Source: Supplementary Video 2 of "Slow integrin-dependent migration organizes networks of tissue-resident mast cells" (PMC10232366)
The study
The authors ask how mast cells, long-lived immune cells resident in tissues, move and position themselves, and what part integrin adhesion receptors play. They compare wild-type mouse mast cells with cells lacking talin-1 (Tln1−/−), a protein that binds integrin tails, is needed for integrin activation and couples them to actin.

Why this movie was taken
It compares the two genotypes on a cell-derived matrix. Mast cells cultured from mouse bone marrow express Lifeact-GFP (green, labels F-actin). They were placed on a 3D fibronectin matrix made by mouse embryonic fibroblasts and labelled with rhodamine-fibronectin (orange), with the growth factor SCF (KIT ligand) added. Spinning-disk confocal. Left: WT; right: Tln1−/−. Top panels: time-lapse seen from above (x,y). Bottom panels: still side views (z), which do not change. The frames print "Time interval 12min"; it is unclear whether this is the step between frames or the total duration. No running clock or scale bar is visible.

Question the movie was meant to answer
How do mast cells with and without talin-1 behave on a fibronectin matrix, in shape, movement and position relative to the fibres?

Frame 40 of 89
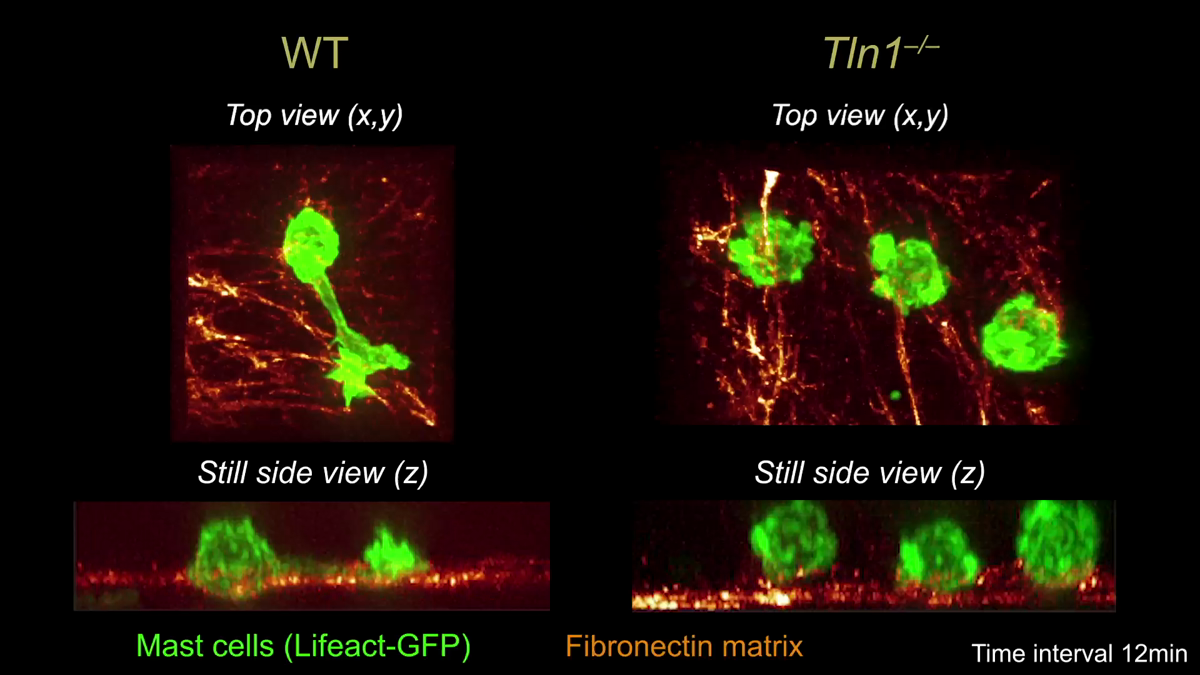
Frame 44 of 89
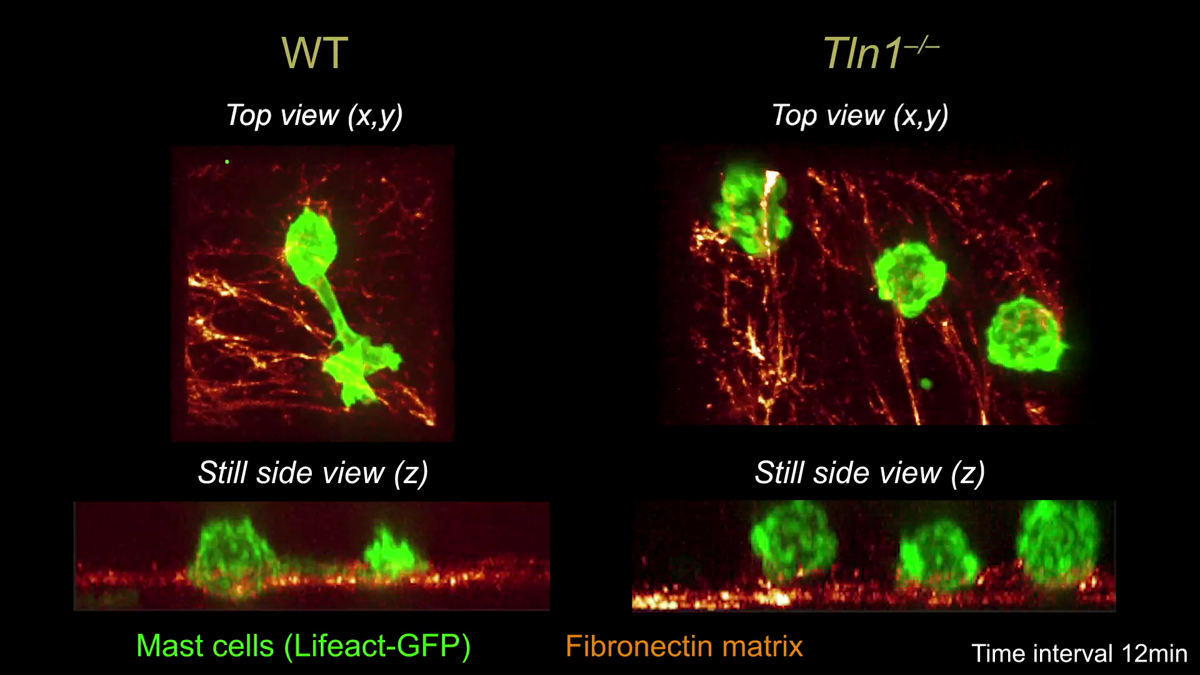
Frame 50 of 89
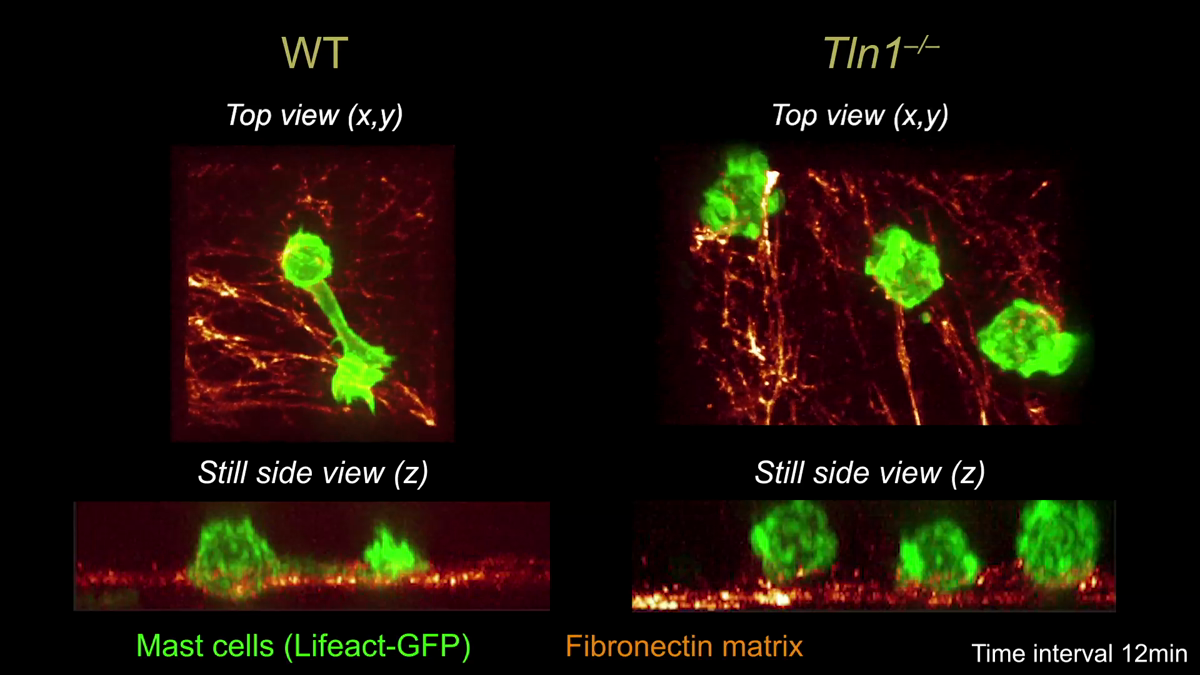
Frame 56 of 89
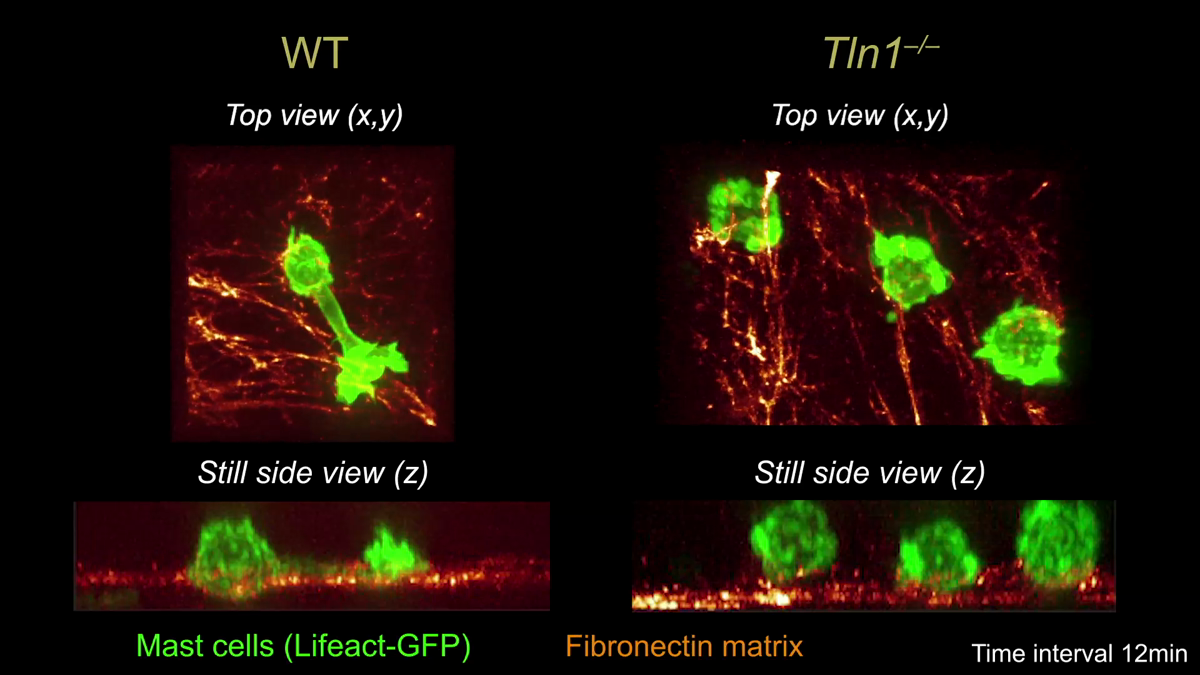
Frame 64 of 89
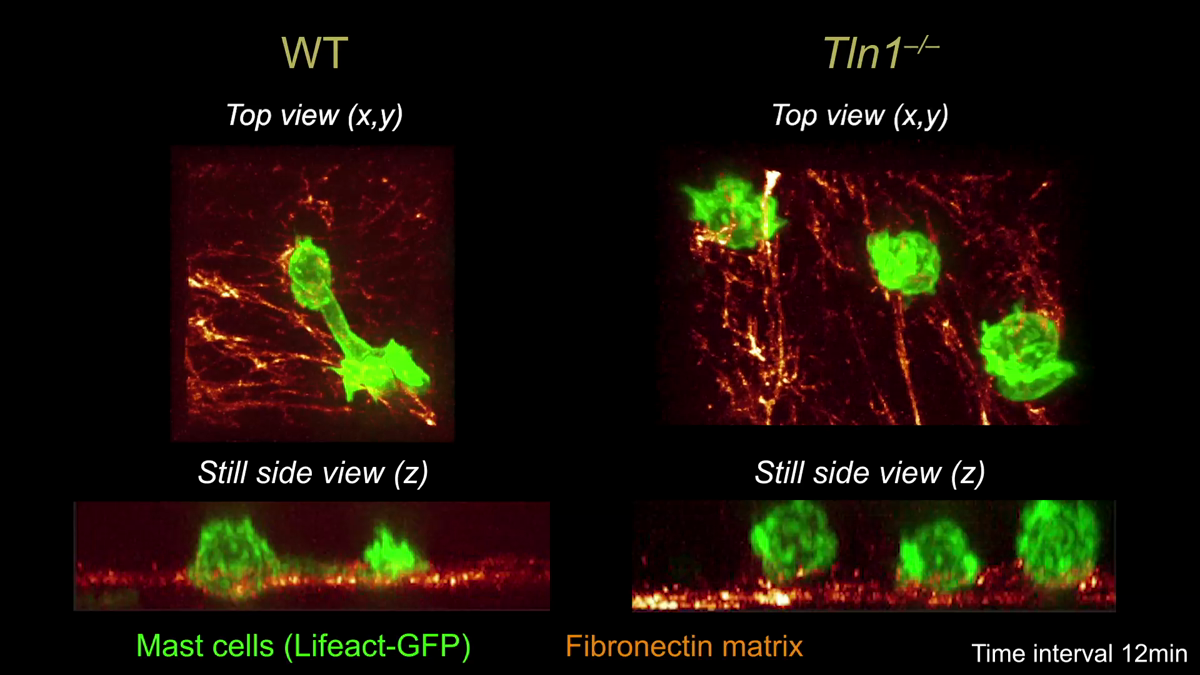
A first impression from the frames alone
Body release with opposite movements of two matrix regions. Seen: the WT body withdraws its far edge toward the stalk and rounds up. The notes record that the abandoned patch recoils away while flank fibres shift toward the stalk and stay displaced; distant fibres hardly move. Inference: one group of adhesions fails under tension while a neighbouring group stays loaded, so a mast cell body can carry separate adhesion domains. Adhesion failure with matrix recoil is known in fibroblasts; here a large body does it while its far-off branched end stays fixed. The displacements are small, so confidence is moderate.

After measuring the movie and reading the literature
Mast cell lets go; matrix moves apart
In one wild-type mast cell, seen once, the fibronectin left behind by a withdrawing edge moved outward while fibres at the cell's flank moved the other way, as expected if the cell had been pulling on both, although force and adhesion were not measured.

The limits come first. This is one wild-type cell and one event. Force, adhesion and myosin dependence cannot be tested here, and two checks that could be run gave little support: the flank did not move comparably when the same cell's edge withdrew on two later occasions, and the knockout panel differs only in the upper tail.

The question is what the fibronectin does when part of a mast cell lets go. A rounded body is joined by a stalk to a branched end on a fibre bundle. Between frames 44 and 52 the far edge withdraws 20 display pixels toward the stalk and the body shrinks in projection. At one stack every 30 s this probably takes about 2 minutes.

The nearby fibres move in opposite directions. The left part of the abandoned patch moves about 2.3 pixels away from the cell and the left-flank fibres about 1.9 pixels toward the stalk. The clearest features move -2.9 and +3.8. The right part of the patch and the right flank move less. The three steps from frame 44 to 50 hold the three largest flank movements and the three largest outward patch movements of 25 steps. The effect is absent before release, fades with distance, is visible in an overlay, and the method recovers a known shift. Both regions stay displaced. The observation is confirmed.

One earlier statement is corrected. Matrix near the branched end is not shown to be fixed: my first measurement included the panel border. Inside the panel the end-region median is about -0.2 pixel or less, but the most distal fibre may move up to about 1 pixel toward the body.

The simplest explanation is mechanical: a patch held under tension was released and relaxed, and the body carried attached flank fibres with it. The first half is likely (about 80%); the second is less certain (about 65%), because pushing by the rounding body remains possible. Separate adhesion domains are not needed. Integrin involvement is plausible, since the paper shows alpha5 integrin on such fibres, but is not seen here. The two other movies opened have no labelled matrix.

The source text passages and the figures opened report no fibre displacement. The nearest known work, Wang and colleagues, showed edge failure followed by matrix recoil, with beads moving forward and rearward, in mesenchymal cells on synthetic fibres. What remains new is only the cell type and the matrix, in a single case. More WT cells, an adhesion marker, myosin inhibition and the raw stacks would settle what held and what let go.

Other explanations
1. Drift, focus or rendering: one shift cannot give opposite movements, and drift in frames 44-52 was about 0.3 px. A local z-tilt as the body rounds cannot be excluded from a projection. 7%.
2. Uncovering or green bleed-through: pixels inside the cell were masked, and fibre clusters move as recognisable objects. 3%.
3. Pushing by the rounding body instead of dragging at the flank, with the patch simply relaxing: fits the lack of flank movement at later withdrawals. About 20% for the flank half.
4. Fibres stuck to the membrane without integrin: not excluded. Tln1-/- control, 3 cells in view: near-cell displacement over frames 44-50 was median 0.65, 90th percentile 1.62 px, against 0.71 and 2.43 px for WT; in the four other windows WT and KO overlap. So only the upper tail at the release differs, and no comparable stretched-body release occurred in the KO panel. Talin dependence is untested.
5. Distinct adhesion domains: not needed; load redistribution gives the same pattern. 5%.

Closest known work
Nearest, opened at passages: PMC6414652 (Wang 2019). NIH3T3 and other mesenchymal cells stretch fibres; trailing-edge adhesion failure gives sudden matrix recoil and body translocation, with large forward AND rearward bead displacements from the former trailing edge. Same: edge release, outward recoil, opposite movement beside the old edge. Different: synthetic fibres, mesenchymal cells, many cells with contractility tests, recoil tens of um per second. Left as new: one mast cell on cell-derived fibronectin, under about 1 um over about 2 min, little net translocation.
PMC8964583 (abstract opening only): fibroblast force transmission under imposed shear.
PMC10232366 (source; opened): integrin-dependent force coupling, no matrix displacement.
PMC7250187 (abstract opening only): human mast cell adhesion to FN through alpha5beta1, no mechanics.
Searches on mast cell traction and on immune cells pulling fibres returned no mast cell case.

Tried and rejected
Global drift (too small in frames 44-52). Equal movement of distant fibres (not seen). Held pictures (unique frames used). Patch pulled back by the protrusion that returns by frame 89: not seen (dy -2.7 to -3.2 at frames 85-89). Claim that far-end matrix is still to 0.05 px: withdrawn, border artefact, see checks. Claim that edge and flank stay coupled through the movie: not supported. Claim that KO fibres clearly move less: narrowed to the release window's upper tail. Weak templates (upper-left and isolated dots) not used; border and caption vectors in the a check map are artefacts. A check returned no output and was rerun as 33 and 34.

